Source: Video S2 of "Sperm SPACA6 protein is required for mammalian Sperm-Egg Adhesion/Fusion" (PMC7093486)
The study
The authors used CRISPR/Cas9 to delete most of the Spaca6 gene in mice. They test what the immunoglobulin-like sperm protein SPACA6 does in fertilization, using matings, in vitro fertilization (IVF), sperm injection and staining.

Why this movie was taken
It accompanies the cumulus-intact IVF assays. Wild-type mouse oocytes, still with their two coverings (cumulus cells and the zona pellucida), were inseminated with sperm from a C57BL/6 Spaca6 knockout male. By the methods, sperm are capacitated for 90 min and used at 10^6 per ml, with 3 h of insemination. A label in the frames reads "Cumulus intact IVF assay with Spaca6 KO sperm". Images look like transmitted light with no fluorescent marker; one panel, no wild-type sperm control alongside. The view differs between the first and last frames; whether the movie joins several clips is not stated. No clock, frame interval or scale is given.

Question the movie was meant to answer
Where are the knockout sperm relative to the oocyte and its coverings, and what are they doing there?

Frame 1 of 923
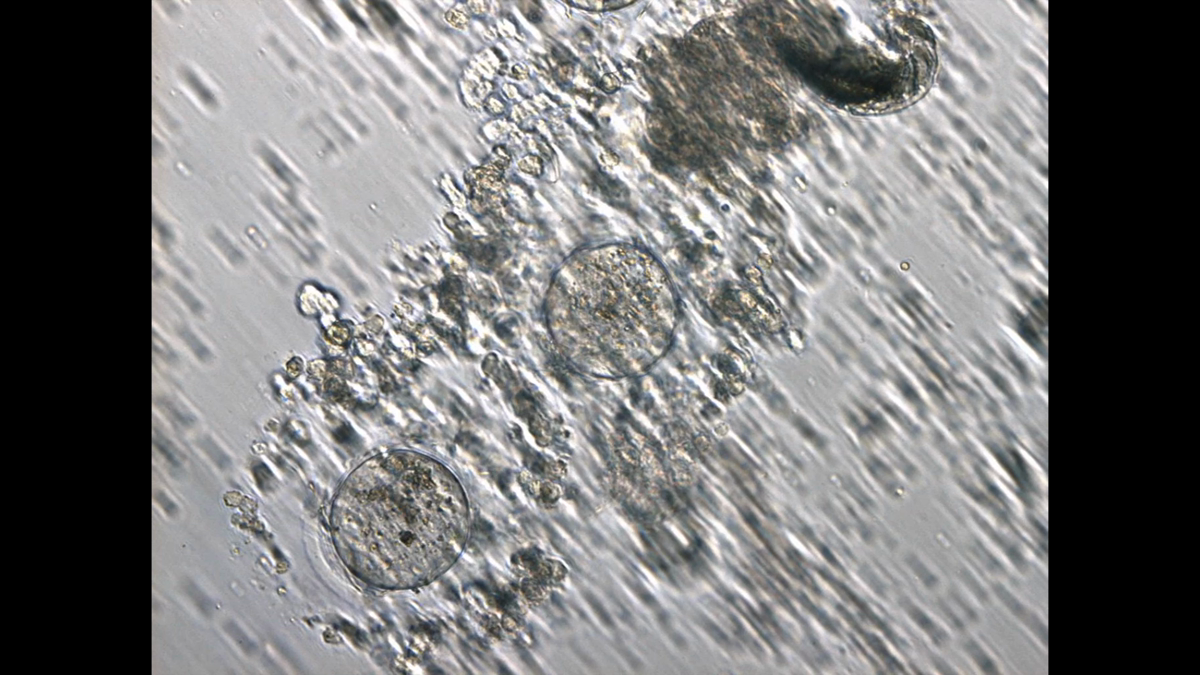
These are ovulated mouse oocytes, each normally enclosed by a glycoprotein coat, the zona pellucida, and then by cumulus cells in a hyaluronan-rich matrix. In normal fertilization, capacitated sperm work through the cumulus, undergo the acrosome reaction, bind and penetrate the zona, and enter the perivitelline space. There they adhere to the oocyte membrane through sperm IZUMO1 and oocyte JUNO, then fuse. Earlier mouse work tied SPACA6 to that last, fusion step. Because these oocytes are wild type and keep both coverings, the assay asks at which barrier sperm lacking SPACA6 stop, if they stop at all.

Two rounded, granular, undivided oocytes lie within a shared cumulus mass, with the edge of a third beside it. The cumulus is already loose, which could reflect expansion before ovulation, dispersal by sperm hyaluronidases, or both. The dense dark mass nearby is unidentified.

Knockout sperm are already at the outlying oocyte. On its open side a small dark head sits in the outer part of a pale, double-edged rim, the zona, with a curved tail trailing out into the cumulus, so this sperm is probably bound to or entering the zona. Between the rim and the oocyte membrane, fine curved lines and short dark marks fill the gap; sperm tails and heads in the perivitelline space explain them best. A still image shows no motility, and the slanted streaks are out-of-focus material rather than swimming tracks.

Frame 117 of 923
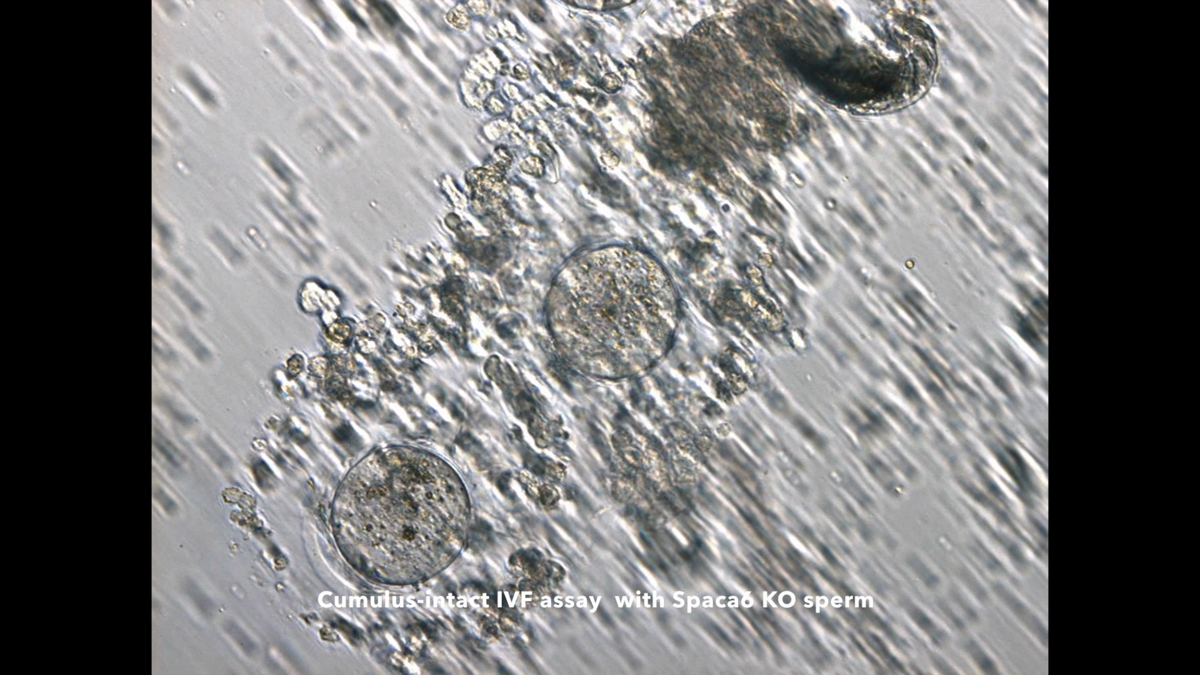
Sperm lacking SPACA6 are alive and beating at the outlying oocyte. The sperm in the outer zona swings its tail between nearly straight and sharply hooked again and again, while its head stays anchored at the rim and the neighbouring cumulus cells stay still. Inside the zona, the curved lines and small dark bodies in the perivitelline gap change their arrangement from one sample to the next, as moving tails and heads would. Some knockout sperm have therefore probably crossed the zona, and they keep moving there.

The outlying oocyte also turns by about 7 degrees within its coat, most of it by frame 100, and shifts by roughly 2% of its diameter, while the rim and the cumulus beside it hold their places. A change of focus cannot turn a cell in the image plane, so this is real rotation; inclusions that appear or fade suggest some rolling out of the plane as well. Sperm beating against the egg surface probably drive it, as seen in other IVF preparations, but fluid drift could contribute. The central oocyte turns by no more than about 2 degrees. Both stay round and undivided, and the cumulus does not loosen further.

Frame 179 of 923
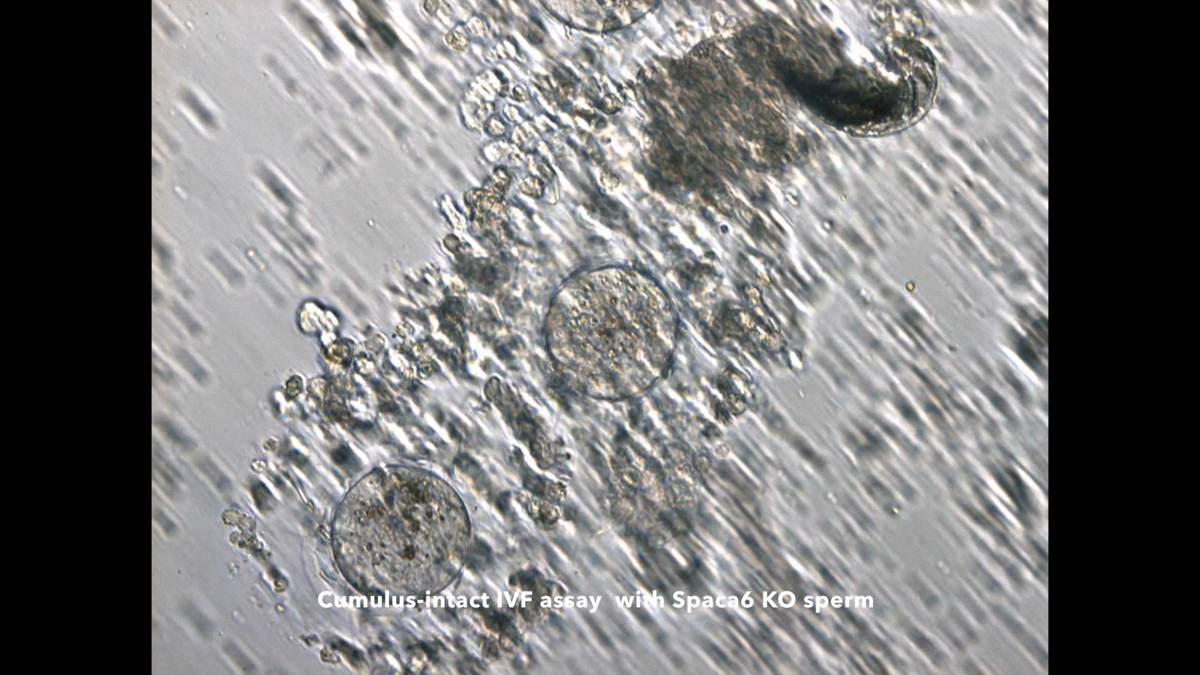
The knockout sperm at the outlying oocyte keep beating, but the egg stops turning. The sperm in the outer zona still bends and straightens its tail around an anchored head, and the lines and small bodies in the perivitelline gap go on rearranging. The oocyte holds within about a degree of the orientation it had reached, so sperm motility alone does not keep it rotating; the beating may no longer be lined up to push one way, or the egg may have settled against its coat.

Late in the interval the oocytes, cumulus cells, dark mass and slanted streaks move together by about 15% of an oocyte diameter. That is the stage being moved, and the streaks, which travel with it, are not swimming cells. The cumulus cells keep their places around each oocyte, so the remaining matrix and cell contacts, or settling on the dish, probably hold the group together.

Both complete oocytes stay round and undivided. Movement inside the zona again favours sperm that have crossed it, while nothing here shows whether any has bound to the oocyte membrane or fused.

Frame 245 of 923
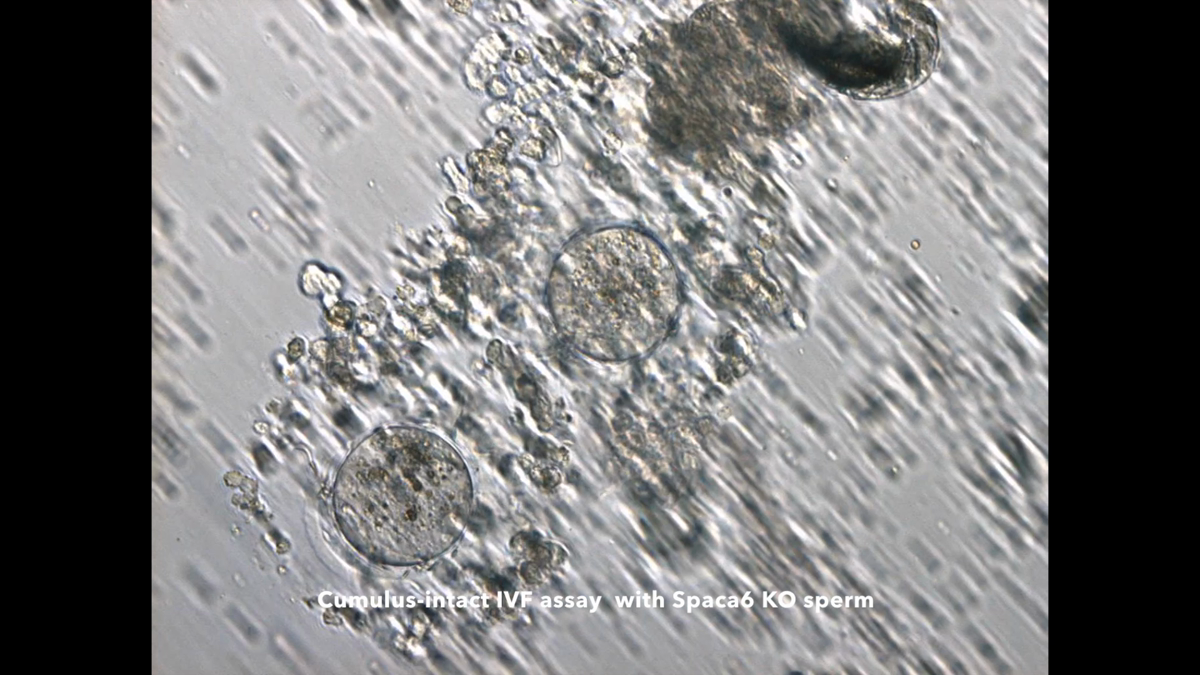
Knockout sperm remain motile both in the zona and beneath it at the outlying oocyte. The sperm in the outer zona hooks its tail and straightens it several times, with its head always at the same point of the rim, so it is anchored and not advancing visibly. In the perivitelline gap below it, elongated bodies of sperm-head size show at different places in different samples.

The displacement of the oocytes, cumulus cells, streaks and dark mass is shared: they go one way and then back past their starting position, as in stage repositioning, so it says nothing about sperm force. Within that shared movement the outlying oocyte neither lags its neighbouring cumulus cells nor turns; its inclusions keep their orientation to within about a degree. Granules in both eggs blur while the stage moves and sharpen when it slows.

All oocyte edges in view stay smooth, neither complete oocyte divides, and the cumulus does not loosen further. The sperm are therefore held up at or inside the zona without a visible response from the egg, although fusion need not alter its outline.

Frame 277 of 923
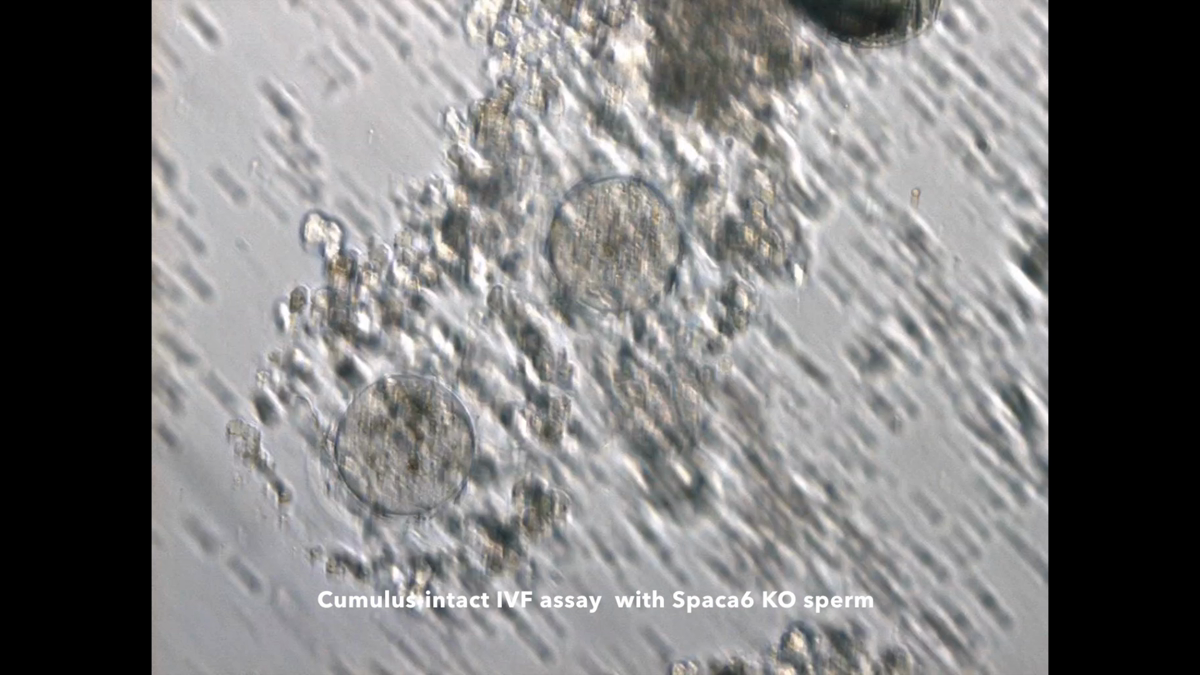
Sperm lacking SPACA6 keep shifting inside the zona of the outlying oocyte. When the stage pauses, two elongated bodies lie in the perivitelline gap, and later a single dark one lies lower in it, while the egg's own inclusions hold their places. Heads that turn or slide between membrane and zona would do this, though heads also darken and fade as they tilt. The sperm in the outer zona bends and straightens its tail with its head still fixed at the rim.

Neither egg is being rolled. The outlying oocyte keeps its orientation to within about a degree and its place among the neighbouring cumulus cells, and the central one turns by no more than a couple of degrees, so changes in its granules are better put down to focus and smearing.

Late in the interval everything travels together by about a third of an oocyte diameter as the stage is moved, and the edge of another cumulus clump comes into view. Both complete oocytes stay round and undivided, and no sperm is seen entering either.

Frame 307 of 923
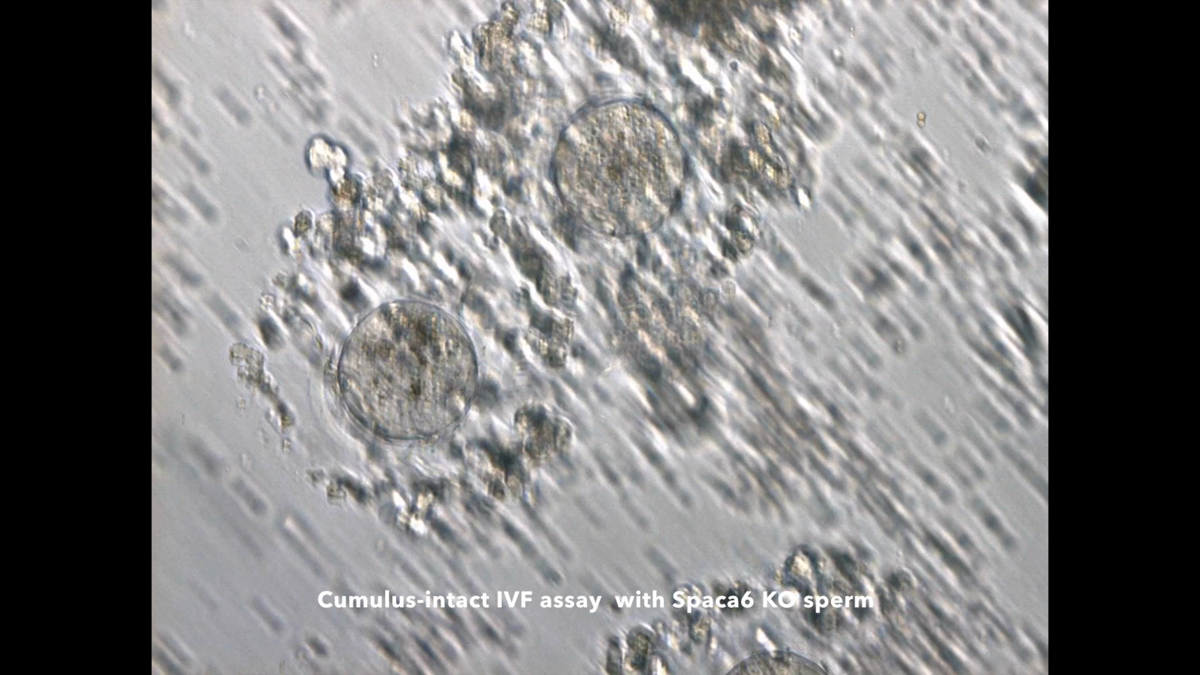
Knockout sperm stay inside the zona of the outlying oocyte: when the stage slows, a short dark rod of sperm-head size lies in the perivitelline gap close to the membrane, and more marks crowd the margin facing the next cumulus group. The sperm in the outer zona is still at the same point of the rim. Most of the interval is smeared by stage movement, so I cannot follow their beating here.

The oocytes, cumulus, streaks and dark mass travel together by a little over half an oocyte diameter, in steps. The same move reveals the granular top of another oocyte under the neighbouring cumulus clump, probably a second oocyte group from the same insemination. The two complete oocytes keep their spacing from each other and from nearby cumulus cells, and the outlying oocyte keeps its orientation, so the sperm are not turning it.

Both complete oocytes remain round and undivided and the cumulus does not loosen further. A sperm head beneath the zona marks passage through that barrier; it does not show whether the head is bound to the membrane.

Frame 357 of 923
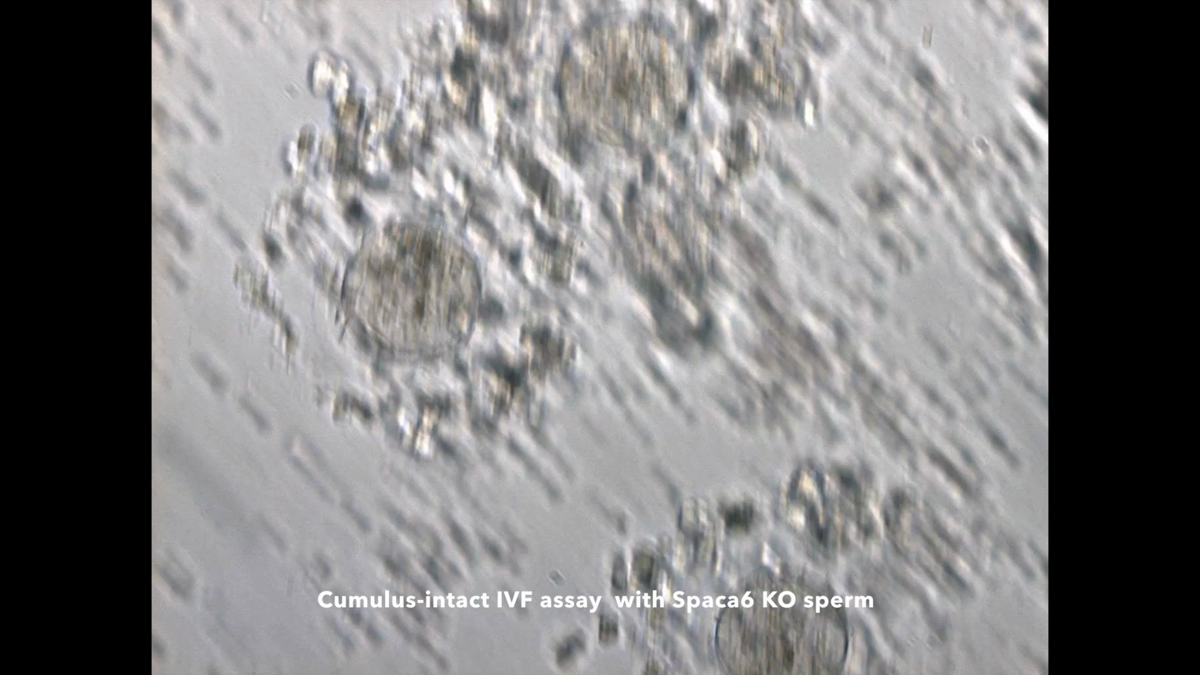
Several knockout sperm are moving within the perivitelline space of the outlying oocyte. While the stage is slow, the gap between membrane and zona first shows no dark head, then two lying end to end along it, then one, then one further along, while the egg's inclusions keep their places. Focus cannot account for this alone, because the egg and nearby cumulus stay about equally sharp; heads that slide along the gap or roll from face to edge explain it. They lie inside the rim, so they have crossed the zona, and they stay outside the membrane.

The sperm in the outer zona remains at its point on the rim. The outlying oocyte does not turn, so the movement of its sperm is not being passed on to the whole egg.

A further stage move, slow at first and fast at the end, carries everything together by a little over half an oocyte diameter and shows more of the second group's oocyte, which has the same round outline and granular cytoplasm. The oocytes remain undivided in the parts that can be seen.

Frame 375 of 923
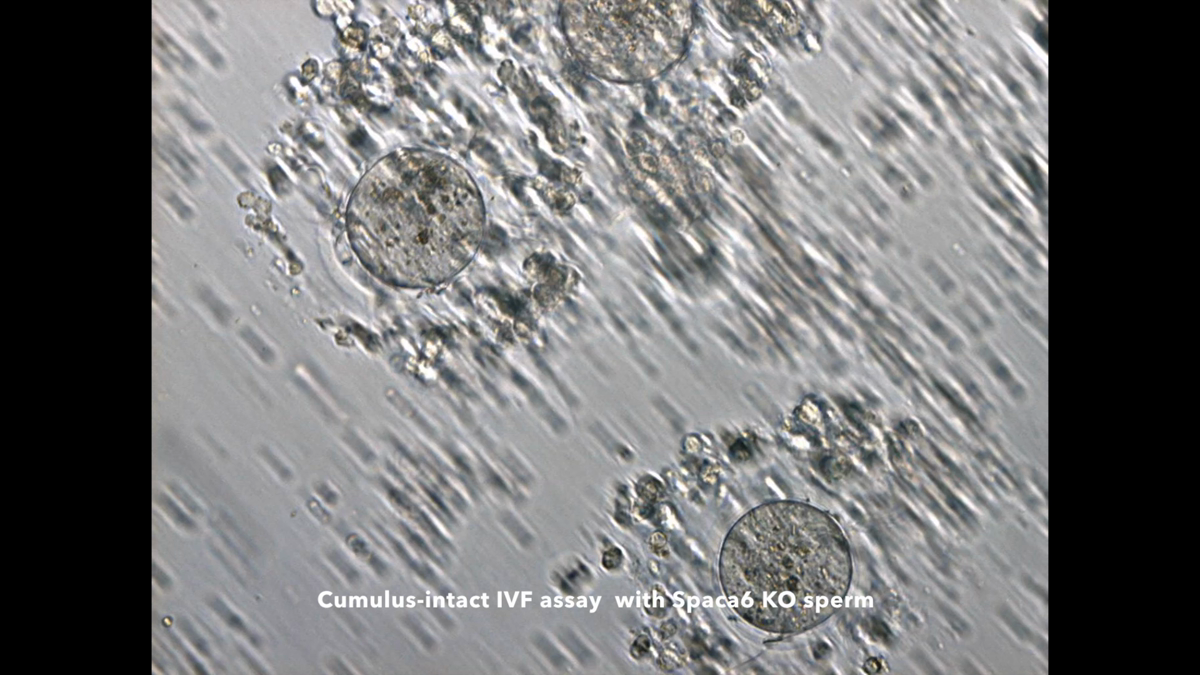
Sperm lacking SPACA6 lie inside the zona of the outlying oocyte and at the surface of a second egg. As the stage stops after another half-diameter move, the outlying oocyte shows sperm-head-sized rods and fine tails in the gap between its membrane and the inner edge of the zona. More rods cluster close against the margin facing the second cumulus group. The sperm in the outer zona is still there with its tail curved outward.

The second group's oocyte, now whole, also carries sperm. On its far side a dark rod lies between membrane and rim, with a fine line continuing outward beyond the rim, as if the head had emerged from the zona while the tail was still held in it. Another rod sits within the rim nearby, and dark heads line the margin nearer the first group.

Knockout sperm have thus probably crossed the zona at both eggs, several at the outlying one. In other mouse work Spaca6-null sperm likewise accumulated in the perivitelline space (PMC7261011). Fast movement smears most of this interval, so motility is better judged elsewhere. The oocytes remain undivided.

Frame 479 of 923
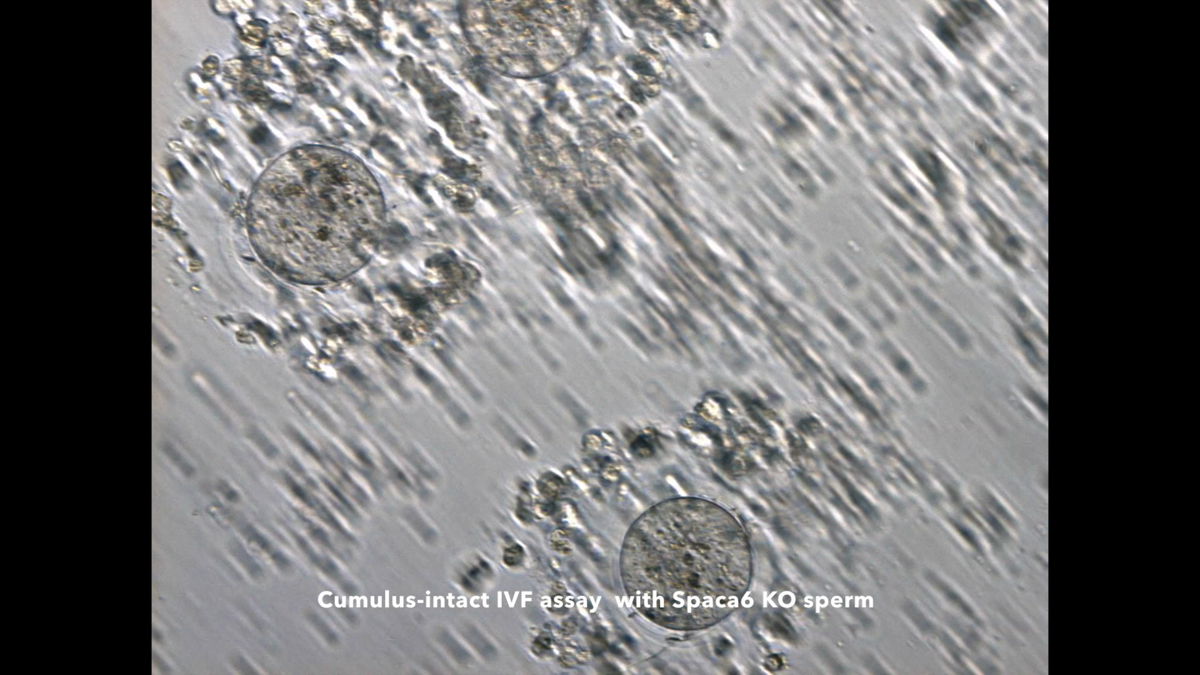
Sperm lacking SPACA6 are swimming and rocking in the perivitelline space of both eggs. With the stage almost still, a head in the outlying oocyte's gap changes position and tilt repeatedly, and the rods against its margin facing the second group swing out from the membrane and back. The egg's inclusions and nearby cumulus cells hold their places and stay equally sharp, so refocusing is not the cause. The sperm in the outer zona keeps beating its tail.

In the second group's oocyte, the rod on the far side alternates between two poses: its inner end reaches obliquely to the membrane, then draws flat, leaving a small gap. The line beyond the rim stays put, as expected of a tail held in the zona while the head works against the oocyte. A rod within the rim flips its tilt, and heads along the margin nearer the first group shift along it.

Spaca6-null sperm in other mouse work penetrated the zona and accumulated there (PMC7261011). Several motile sperm beneath one zona fit a block after zona crossing. The oocytes remain undivided; late stage moves carry everything together.

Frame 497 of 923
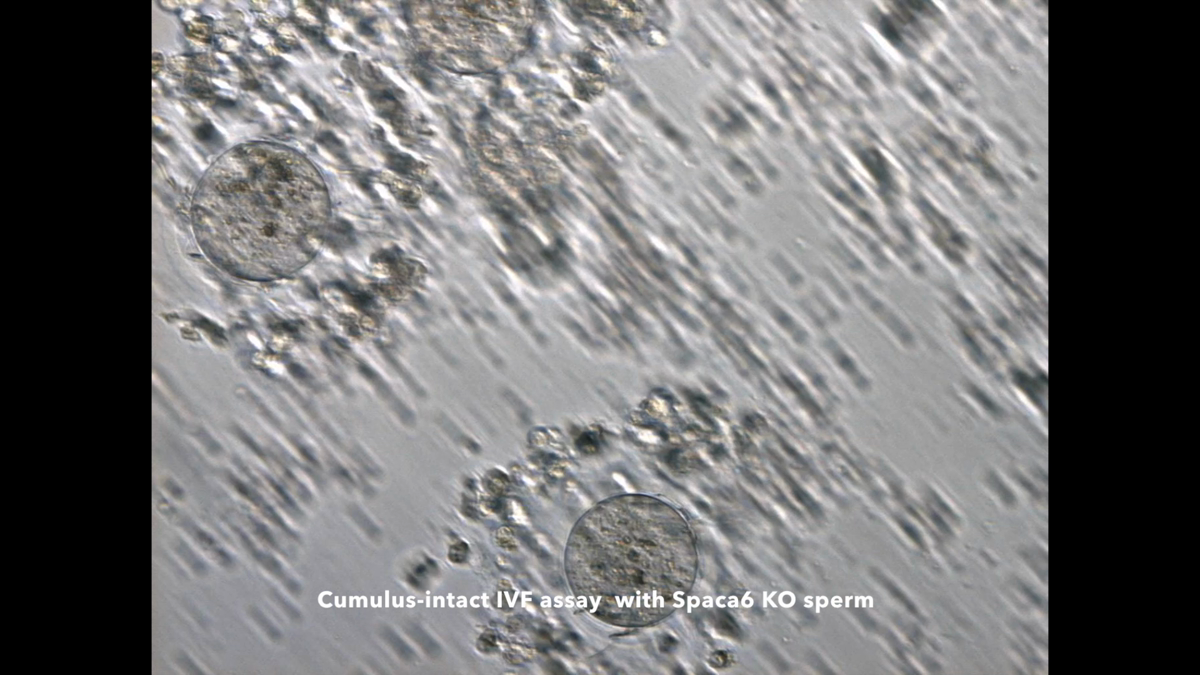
Knockout sperm stay confined beneath the zona of both eggs and go on moving in place. As the stage carries everything sideways by about 40% of an oocyte diameter, mostly at the end, a dark rod in the outlying oocyte's perivitelline gap keeps its position against the membrane, so this head is held there for now. Other marks on the margin facing the second group change tilt and grouping. The sperm in the outer zona bends and straightens its tail, its head still fixed at the rim.

Under the second group's oocyte, the inner end of the rod on the far side shifts its angle at the membrane while the tail-like line beyond the rim holds. That contrast is what an anchored, beating sperm would give: fixed at the zona, free at the head.

The outlying egg's inclusions keep their arrangement, so the sperm are not rolling it, and both complete oocytes remain undivided. Held and moving heads therefore coexist outside the membrane; which of them, if any, adhere to it is not visible, and no head is seen entering.

